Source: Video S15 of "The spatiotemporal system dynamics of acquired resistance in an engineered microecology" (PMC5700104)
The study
The authors built two non-motile E. coli strains and follow their growth in space and time on agar plates. The killer (NB003) constitutively makes the diffusible signal AHL; in the prey (DZ10), AHL bound to LuxR switches on a lysis protein. Arabinose and IPTG induce LuxR in the prey.

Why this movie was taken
It is a robustness test with the starting prey-to-killer ratio changed from the usual 1:1 to, by the order of the text, 2:1 (the companion movie is 1:2). Prey was spread evenly over a rich LB plate and dried, then killer culture was dotted at the centre. No arabinose or IPTG was added; the medium contains doxycycline. One whole plate (standard diameter 8.5 cm) is imaged in colour on a flatbed scanner at 37 °C, one frame per hour, 0 to 100 h (clock printed). No fluorescence is imaged. Any red tint is probably a computed overlay marking the recent rate of brightness change; the paper states this only for Videos S1 and S4. No scale bar.

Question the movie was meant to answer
How does bacterial growth across the plate change over time and with distance from the central killer spot at this starting ratio?

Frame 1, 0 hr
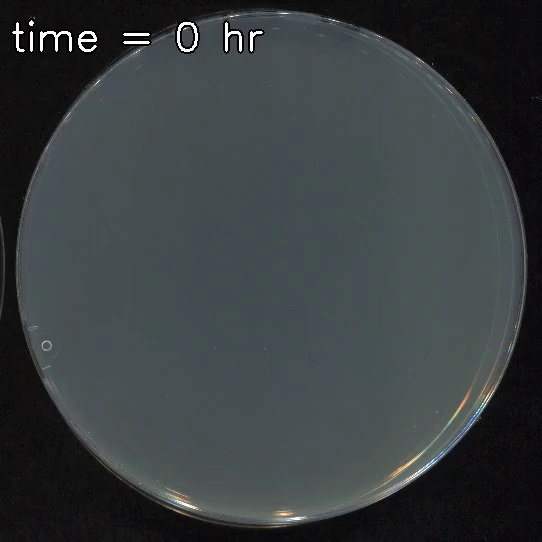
Two non-motile *E. coli* strains share this plate: prey (DZ10), spread as an even lawn, and killer (NB003), dotted at the centre. Because neither strain can swim, any pattern must come from local growth and death and from molecules diffusing through the agar. The killer constitutively makes AHL, which should spread outward and enter prey cells. There it binds LuxR, and the complex switches on a lysis protein that bursts the cell. With no arabinose or IPTG added, the prey should hold only leaky levels of LuxR, so killing may be weak or absent. Small molecules like AHL typically take many hours to diffuse a centimetre in agar, so an effect could appear late and depend on distance from the centre. Nutrients are also drawn down locally, so slower growth alone would not prove lysis. The experiment tests whether the spatial growth pattern survives a changed starting ratio, probably 2:1 prey to killer.

At 0 h both populations are too sparse to scatter detectable light: the agar is nearly uniform, with neither a lawn nor a central killer spot. The cells are probably in lag or just starting to divide, with little AHL yet made. This frame is the baseline against which later brightening will report accumulating biomass.

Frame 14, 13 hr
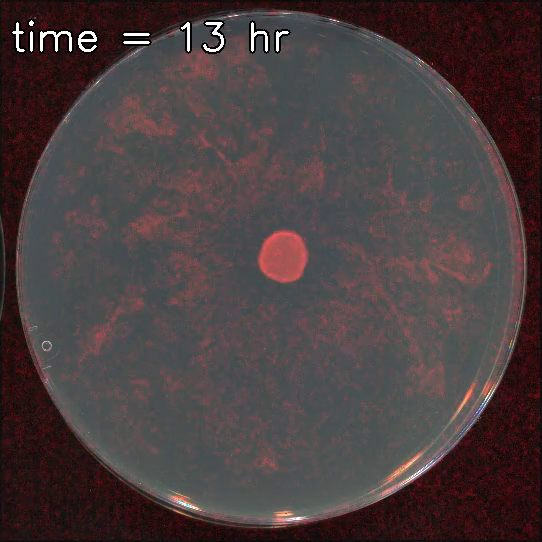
The killer population becomes dense enough to scatter light first, and the prey lawn follows a few hours later. The killer appears by 9 h as a speckled disc and is solid by 11 h, whereas the prey shows only traces at 11 h and widespread patches at 13 h. The killer need not divide faster: its cells were concentrated in one droplet while the prey was spread over the whole plate, so the prey probably needed several more doublings to become visible. The disc barely widens, as expected for non-motile cells thickening in place, and its stronger rim at 13 h probably marks edge cells with better access to fresh nutrients.

The prey's swirling patches probably reflect uneven spreading and drying. If the tint is the rate overlay, they mark active brightening; similar speckle outside the dish makes the faintest signal unreliable. Prey signal looks weak immediately around the killer, but with such patchy growth this cannot yet be attributed to AHL-triggered lysis or nutrient competition.

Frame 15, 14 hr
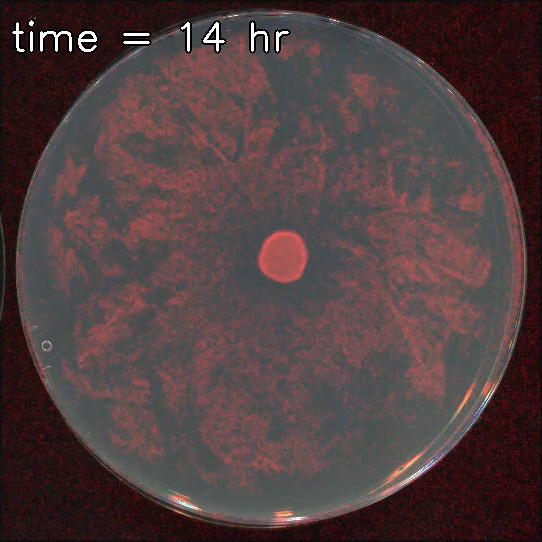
The prey lawn is in rapid growth, and within one hour it goes from scattered patches to a connected sheet over much of the plate. The new signal mostly thickens and joins the 13 h patches. That fits non-motile cells multiplying where they were deposited: a doubling or two can lift many neighbouring areas past the detection limit almost together. Gaps, and the bare margin near the dish wall, were probably seeded more thinly and lag behind.

The weak zone around the killer is now more convincing, because prey has filled in around it on most sides while a fuzzy ring roughly half a centimetre wide stays faint. Prey there has not disappeared; it has failed to brighten. Nutrient drawdown by the dense killer population could explain this, as could AHL acting on leaky LuxR, since both act over such distances within 14 h. The killer disc keeps its size and brighter rim, so it is not spreading into this zone.

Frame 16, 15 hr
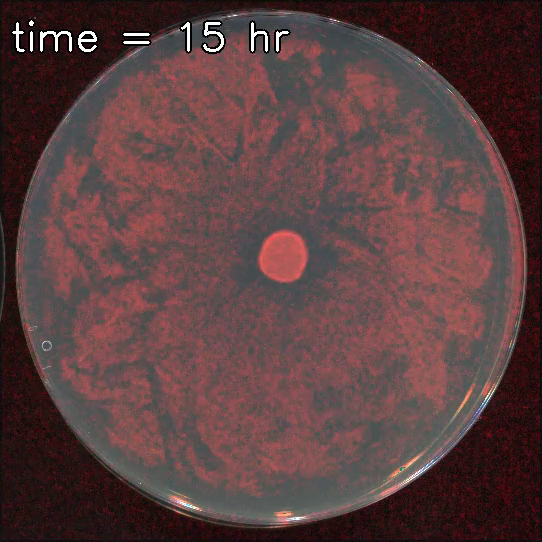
The prey lawn is still growing fast and now forms an almost continuous sheet. Prey mostly fills in by brightening within and beside existing patches, which narrows the broad gaps to thin channels, some of them between the killer and the dish wall. Such channels lie far from the killer as well as near it, so they fit thin seeding better than a diffusing signal. The outer margin also remains sparse.

Around the killer, prey signal has crept inward on several sides, especially below the disc, and rises gradually with distance. The weak zone is therefore shrinking into a narrow, uneven halo with short extensions to either side. This looks more like delayed or slowed growth than a spreading front of lysis. Local nutrient drawdown would suffice, though weak AHL–LuxR killing that only partly offsets division remains possible. The killer disc keeps its size while its rim stands out less, probably because growth at its edge and interior is becoming more similar.

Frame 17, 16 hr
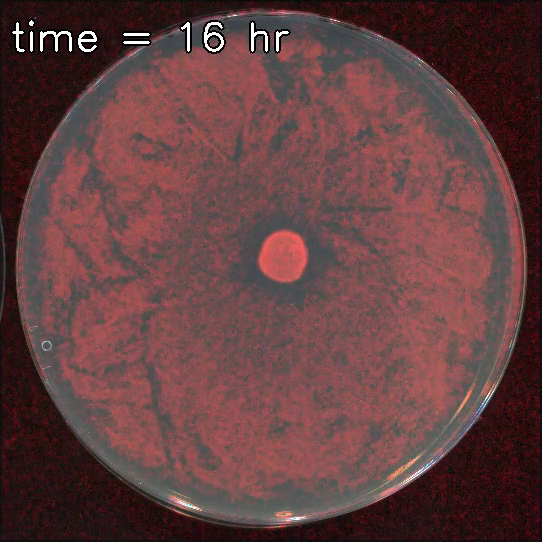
The prey lawn is still multiplying, but prey right beside the killer is not keeping up. Across the plate, including the broad area between the killer and the lower dish wall, the signal becomes stronger and more even as thinly seeded gaps fill. The remaining channels keep their places, as expected for non-motile cells growing where they landed. Prey from about 4 mm beyond the disc outward brightens too, and its growth becomes more even.

This leaves the halo as a tight, more sharply bounded dark ring only 2–3 mm wide around the killer. Prey on its outer edge is still gaining on most sides, while prey in the innermost couple of millimetres has barely changed and is already growing more slowly than it did at 13–14 h. These cells have not lost biomass, so nothing here shows that any have burst. Local nutrient exhaustion beside the dense killer population fits, as does leaky LuxR letting AHL trigger enough lysis to cancel much of the division. The killer disc keeps its size, so killer cells are not invading the halo.

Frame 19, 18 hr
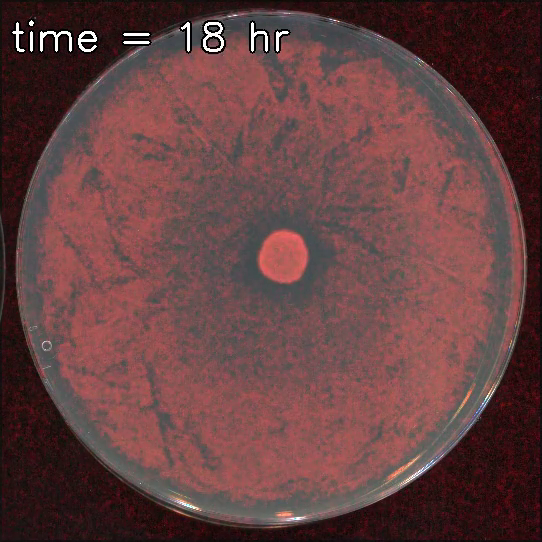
Prey growth is now graded with distance from the killer, and only the cells closest to the disc have clearly slowed. Within about 3 mm of the disc, prey is brightening at roughly half its 13 h pace; at about 4–7 mm beyond the disc it has slipped by about a fifth; and farther out the lawn is growing as fast as at any time so far. The growth signal flickers lower around the killer at 17 h and partly returns at 18 h, but brightness keeps climbing steadily through both hours, so that dip is not an arrest.

Prey limited only by its own crowding should slow first in the earliest, densest patches, yet here the slowest prey is the sparse prey beside the killer. Something diffusing to or from the disc is therefore likely. Nutrient drawdown and AHL acting on leaky LuxR both predict such a gradient. No prey has lost biomass, so there is no sign of cleared lawn or lysis. The killer is still thickening quickly without spreading outward. Farther out, the lawn becomes more even as thin gaps and part of the sparse margin fill in.

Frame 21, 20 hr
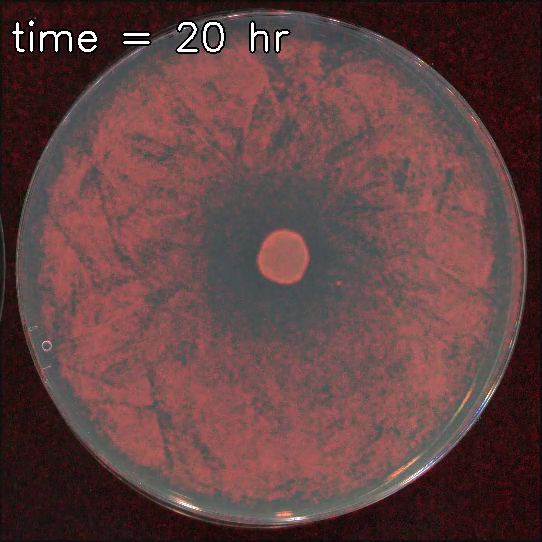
Growth is now failing in a much broader zone of prey around the killer. If the tint reports rate, the growth-poor halo has widened quickly at 19 and 20 h, from about half a centimetre to about one centimetre beyond the disc on all sides. Non-motile cells could not travel that far, so a diffusing cue, nutrient loss or AHL, has probably passed a threshold. The slowing prey keeps the biomass it had built and still brightens a little, so this is weakening growth rather than clearing.

The killer is slowing too: its interior signal fades steadily while its rim stays more active, probably because edge cells are better fed. AHL-triggered lysis should not affect the killer, so this hints that central nutrients are running low. It does not exclude leaky LuxR killing in the prey, and clearing by lysis is still not evident.

Just outside the halo, prey keeps growing at an almost unchanged pace, which makes the boundary between slowing and growing prey easier to see. The outer lawn keeps growing fastest of all.

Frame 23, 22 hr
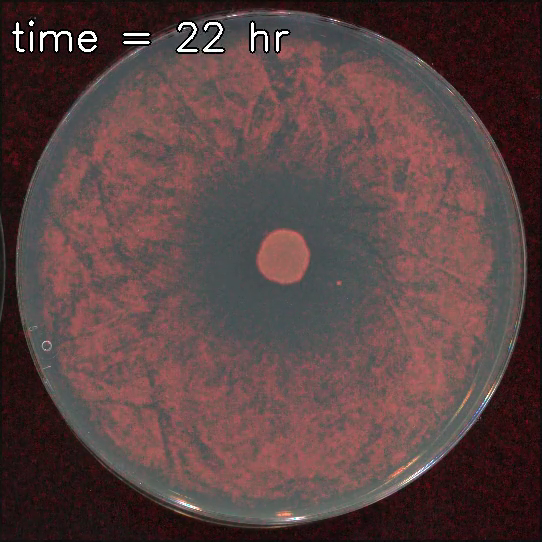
The growth arrest keeps spreading outward through the prey. The growth-poor halo widens at 21 and again at 22 h, now reaching a little over a centimetre beyond the killer on all sides, and the last faint prey signal inside it fades. The prey just outside, which was still growing steadily at 20 h, is now being overtaken. A soft front advancing about two millimetres in two hours in non-motile cells still points to a diffusing cue. The arrested prey levels off without losing the biomass it already had.

The outer lawn is also slowing: its signal becomes thinner and patchier, even far from the killer, probably as LB nutrients run down plate-wide. This makes depletion a growing part of the picture, but does not exclude AHL acting on leaky LuxR.

The killer stays strongly marked and keeps thickening, and its interior has faded little further, which weakens my 20 h hint that it is running short of food. A tiny spot within the halo also persists, possibly a colony of splashed killer or lysis-escaping prey. Sustained growth there would argue against complete nutrient exhaustion.

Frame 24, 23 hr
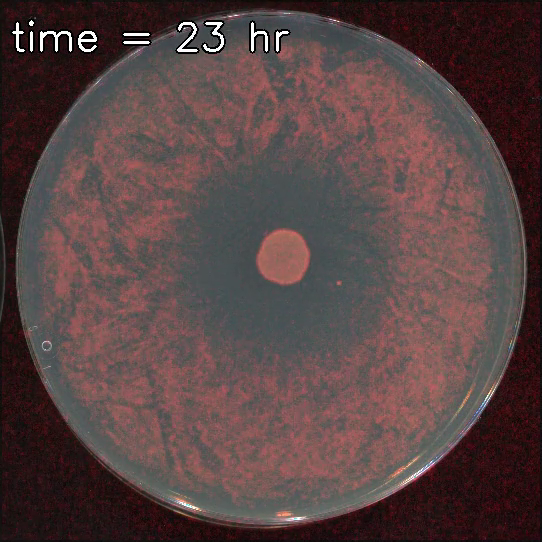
The outer prey lawn keeps losing growth rate, while the arrest around the killer advances little this hour. If the tint reports rate, prey toward the lower-left wall has slowed most clearly: patches that were nearly continuous at 22 h are now thinner and more broken, right out to the lawn's outer fringe. Slowing this far out, with still-active prey between it and the halo, is not a front spreading from the centre. It more likely reflects the lawn using up its own nutrients or crowding itself.

The halo still reaches a little over a centimetre beyond the disc, and its edge moves too little to separate from the patchiness of the lawn. One quiet hour cannot show that the front has stalled, but a diffusing cue should slow as it spreads and dilutes.

The killer and the tiny spot in the halo remain marked, suggesting that some growth is still possible there. That mildly disfavours complete nutrient exhaustion, but no clearing yet demonstrates prey lysis.

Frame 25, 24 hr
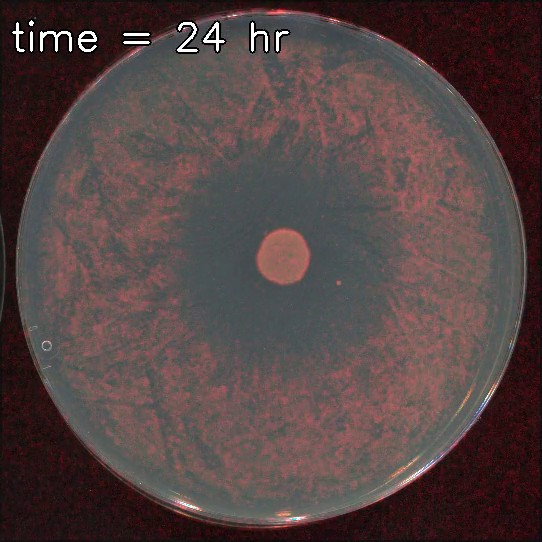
The outer prey lawn is running down unevenly, and the sector toward the upper-left wall slows most this hour. Patches there that were still nearly connected at 23 h fade and break up, while prey between this sector and the killer stays more active. As at the lower-left wall earlier, slowing that skips the nearer prey points to local nutrient use or crowding rather than a signal from the centre.

Where the rate signal fades, the prey leaves a visibly paler lawn than the dark agar of the halo. These outer cells therefore seem to be slowing after building substantial biomass, whereas prey near the killer stopped at a lower density. Nutrients lost to the killer could cause that early stop, as could AHL–LuxR lysis offsetting division; the halo has not visibly gone from dense lawn to cleared agar.

The halo's inner fringe loses a little more signal, and its edge creeps out by only about a millimetre, to roughly 1.4 cm beyond the disc. The killer and the tiny spot remain marked.

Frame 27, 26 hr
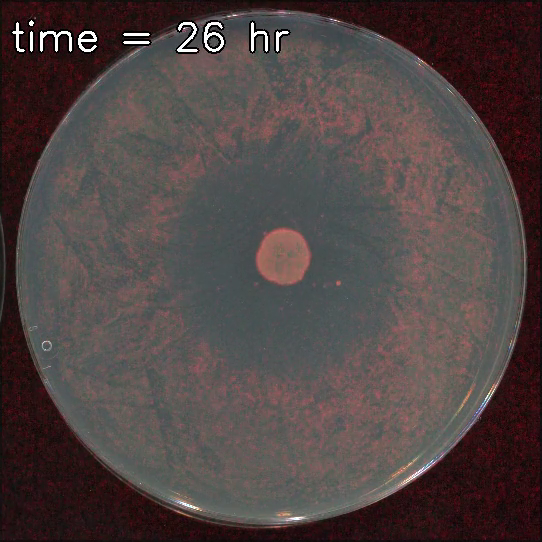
The prey is now slowing from both sides. The outer lawn loses growth rate over the whole 24–26 h interval, most clearly toward the lower and left walls, where pale, dense lawn remains as the rate signal fades. That fits cells moving toward stationary phase as they use up their local nutrients, although the lawn is still gaining some biomass. Meanwhile the arrested zone pushes out by only about another millimetre, to roughly 1.5 cm beyond the killer. Its advance has slowed from about a millimetre an hour at 20–22 h to about half that, as expected for a diffusing cue that weakens as it spreads. Prey just outside that edge keeps the strongest signal below the disc, probably because it is less dense and less depleted.

Within the halo, a few faint specks appear near the killer by 26 h, some in line with the older spot. If they persist, they could be colonies of splashed killer or of prey escaping lysis, and would weaken complete nutrient exhaustion as the cause of arrest. The killer's rim again stands out from its slightly mottled interior, so edge cells are probably growing faster. Lysis is still not demonstrated.

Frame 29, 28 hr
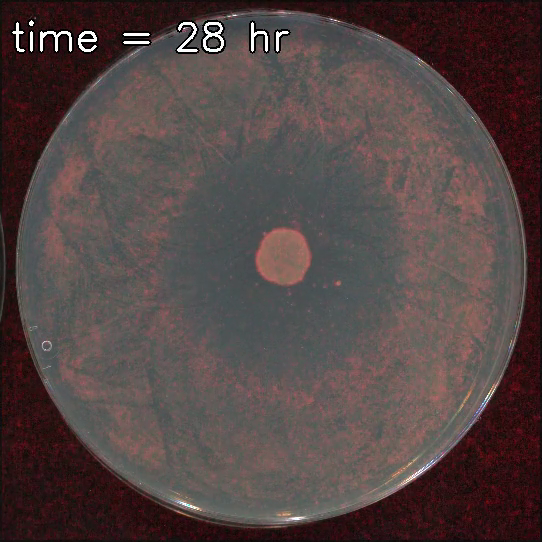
The outer prey lawn is still gaining biomass, but ever more slowly, and the halo has almost stopped widening. The growth signal looks a little stronger at 28 h in patches near the wall, but it rises at the same time in the arrested halo and outside the dish, and the lawn's actual brightening slows steadily through these two hours. The change is therefore mostly noise in the marking, not a revival. The fastest-growing prey is now the band just outside the halo. Those cells were held back earlier, are less dense, and probably still have food that the outer lawn has used.

The halo's edge stays about 1.5 cm beyond the disc, and the prey inside it holds its biomass with almost no further gain. A cue diffusing from the centre may have reached its effective limit, or the remaining prey may be too dense or too well grown to respond in the same way.

Inside the halo, the specks persist and more appear on several sides of the killer. Such isolated, late growth fits prey that escaped lysis or scattered killer cells, and further weakens complete nutrient exhaustion; it does not prove lysis. The killer's rim stays marked around a more uniform interior, with only slight widening.

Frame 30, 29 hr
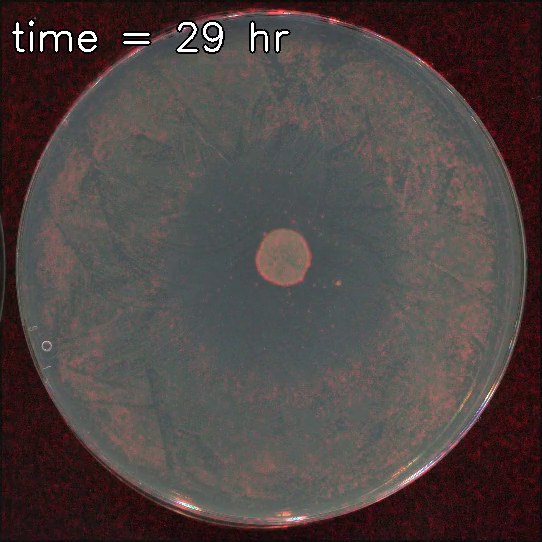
The prey lawn has almost stopped growing and is at its densest so far. Its brightening slows to a small fraction of the pace of a few hours ago over most of the plate. If the tint reports rate, the loss is clearest below the killer: prey midway to the wall fades to an even, pale lawn, while a thin, broken fringe beside the halo stays more active. Prey in the middle has probably depleted its local nutrients or become crowded. The fringe, held back earlier, is still catching up: it has gained the most biomass of any prey over the last three hours. Fresh tint on the dish wall suggests a slight plate or lighting shift, so some of the fading in the marking may not be biological.

The halo keeps its edge, with no sign of dense lawn clearing, so lysis remains unproven. The killer's interior also fades while its rim stays marked, consistent with better-fed edge cells. Specks persist inside the halo, supporting small surviving colonies over complete nutrient exhaustion, though their identity is unknown.

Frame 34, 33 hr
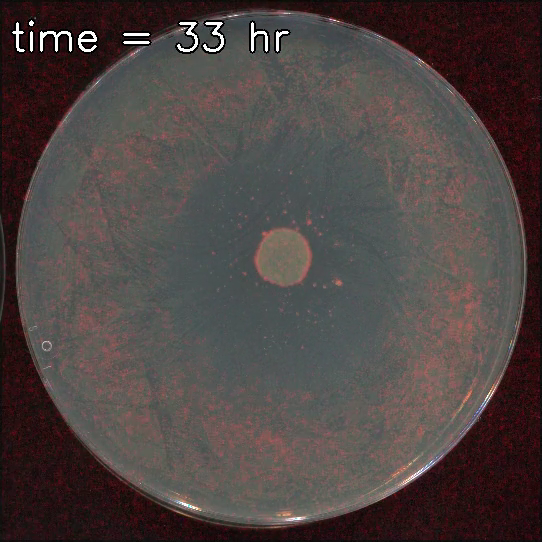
The dense outer lawn has begun to lose light-scattering biomass, the first real loss anywhere on the plate. From about 30 h its brightness falls, first near the wall, notably on the right and above, and by 33 h in a broad ring reaching in to the halo's edge. By then it has lost roughly an eighth of what it had built. The broad ring of tint at 33 h lies on this dimming lawn, so the tint here marks change in brightness, not growth. A scanner drift is unlikely, because the killer and the inner halo brighten over the same hours.

Prey spread alone on the paper's companion plate shows no such fall at this age, while the other changed-ratio plate does, so the loss probably depends on the killer. AHL acting on leaky LuxR could be lysing these cells. Yet a loss that begins farthest from the killer is not a simple outward front; starved, crowded cells may lyse more readily, or die and shrink.

Inside the halo, specks grow into distinct colonies, most within about a centimetre of the killer, and the older spot becomes a small cluster. Food there cannot be exhausted. Lysis-resistant prey or splashed killer cells would look similar. The killer keeps its active rim.

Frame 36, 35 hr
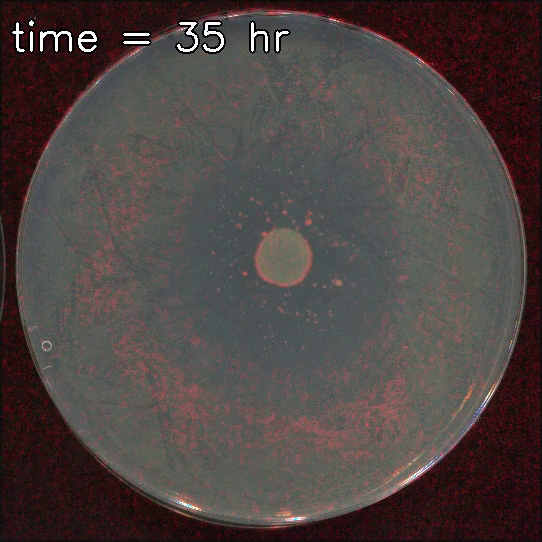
The loss of lawn is moving inward, toward the killer. Prey near the wall on the right now dims only slowly, while the strongest loss of brightness lies nearer the halo, below and to the lower left of the killer. Even the prey at the halo's edge has lost a little. The outer lawn is now down by about a sixth of the biomass signal it had built by 29 h. The band of tint below the killer marks this loss, so it should not be read as a new round of growth.

Non-motile cells cannot have moved, so successive parts of the lawn must be dying, lysing or shrinking in turn. Dense outer prey stopped growing first and dims first, which suggests that the cells' own state helps to set the timing. AHL acting on leaky LuxR in starved prey is one explanation; starvation alone is less likely, since prey spread without the killer does not dim at this age on the companion plate. The halo looks slightly smaller partly because the lawn around it has faded toward its level.

Colonies inside the halo keep strengthening and multiplying, especially above the killer, while most prey between them stays dark. The killer's rim remains active, with only slight widening.

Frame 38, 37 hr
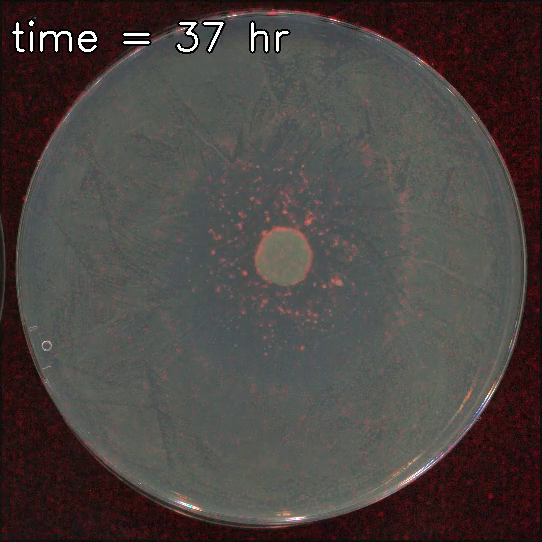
The outer lawn has almost stopped dimming, and the strongest change on the plate is now real growth in the colonies close to the killer. The band below the killer breaks up at 36 h and is nearly gone by 37 h, leaving an even lawn about a fifth short of the biomass signal it had built by 29 h. Whatever was removing or shrinking these cells has nearly run its course, and most still stand, so most prey there probably tolerated it. A narrow fringe at the halo's edge, clearest on the right, is gaining brightness again.

Inside the halo, colonies change little at 36 h, then brighten sharply by 37 h and become more numerous, notably above the killer. Their gain while the lawn dims rules out a plate-wide brightness shift. With few dense neighbours they probably still have food, perhaps including contents of lysed prey. This fits lysis-resistant prey, but scattered killer remains possible. The killer's active rim weakens along its lower side, hinting that its edge growth is slowing there.

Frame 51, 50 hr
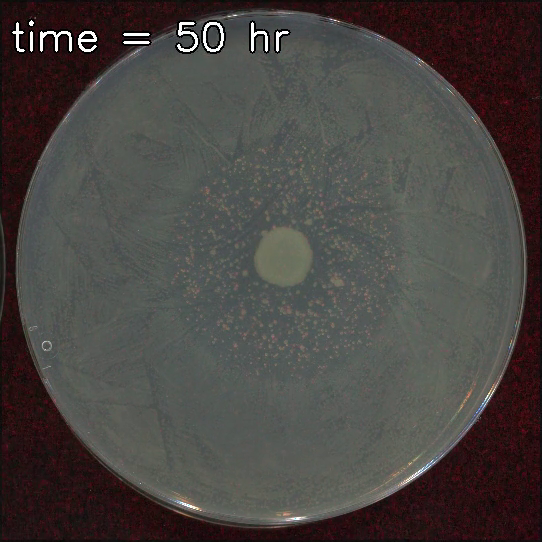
Survivors inside the halo go through one large burst of growth and then nearly stop. Colonies first seen near the killer are joined by many more farther out, with activity reaching the halo's whole edge by 41 h; countable colonies more than double, from roughly 230 to over 500. Those nearest the disc are half-grown by about 37 h, those near the halo's edge by about 42 h. Growth then tails off until 50 h, leaving separate pale colonies on dark agar. The outer lawn barely changes.

So much late growth shows that nutrient exhaustion alone cannot explain the earlier arrest. Inhibition by AHL and leaky LuxR fits better, with rare lysis-resistant prey each founding a colony. The ground between them brightens only slightly, partly perhaps from neighbouring colonies, so any general relief from AHL was weak. Colonies filling the halo to its edge make splashed killer less likely. On the paper's plate with AHL in place of the killer, similar late colonies appear where no killer exists, which supports prey survivors, though that plate was induced and nothing here identifies the strain.

The killer's active rim also fades after 41 h with hardly any spread, so shared food has probably run low. Lysis in the halo remains inferred.

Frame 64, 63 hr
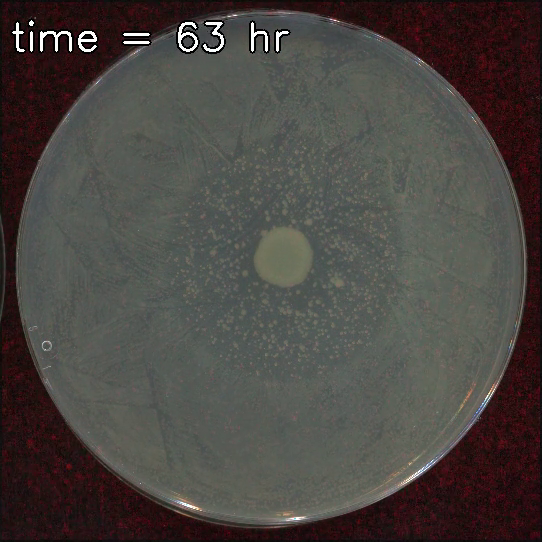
The halo survivors have almost stopped growing, while the outer lawn begins a slow recovery. The halo colonies, still weakly active at 50 h, lose nearly all their rate signal by 52 h and then keep their positions and nearly their sizes to 63 h. They stay as separate pale colonies, as expected for non-motile cells whose shared food has probably run out, though accumulated waste could also hold them back.

The ground between the colonies does not fill in. The halo is therefore a lasting record of the earlier inhibition. It need not mean AHL is still acting: prey there may have lysed, or the colonies may have eaten what was left before any recovery.

Beyond the halo, the lawn that dimmed after 29 h is slowly brightening again, by roughly a tenth of its original gain since 50 h, and fine pale specks start to appear in it, mainly on the right. The faint flecks of rate signal there at 56–61 h therefore probably mark real growth. Lysis-resistant prey feeding on dead neighbours could do this, as could ordinary survivors regrowing in an ageing culture. The killer neither spreads nor visibly shrinks, consistent with stationary phase.

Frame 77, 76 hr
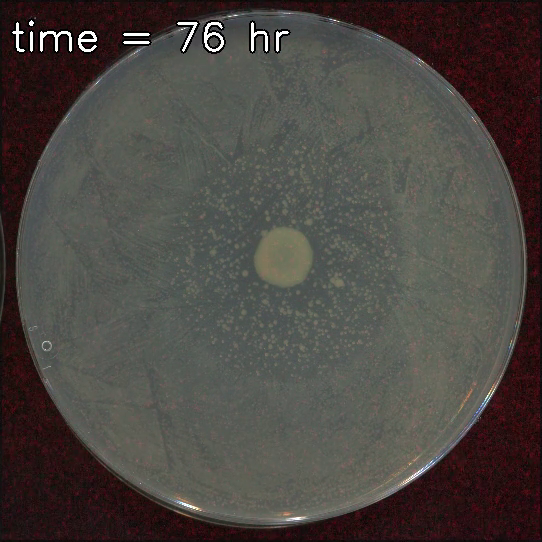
The outer lawn keeps recovering, and the killer brightens briefly. Fine pale specks multiply across the lawn, out to the thinly seeded margin by the dish wall, and its brightness returns to about the level it had before dimming at 30 h. Specks are most numerous on the right but appear in every sector. This looks like many small colonies growing up within the old lawn, probably resistant prey living on material from dead neighbours. Prey spread alone on the companion plate shows no such rise at this age, so simple drying or ageing is a poor explanation.

If the tint reports rate, a faint signal appears across the killer's interior around 72 h, is strongest near 74 h and weakens by 76 h, leaving the disc a little paler with almost no change in width. Earlier activity sat mainly at its better-fed rim, so an interior gain is less easily explained by fresh food from outside. Killer cells may be recycling material from dead neighbours, but ageing or drying of the thick cell layer could also change how it scatters light.

Halo colonies keep their positions and sizes, and the prey between them still does not recover. The halo pattern therefore looks settled, although that cannot show whether AHL remains active.

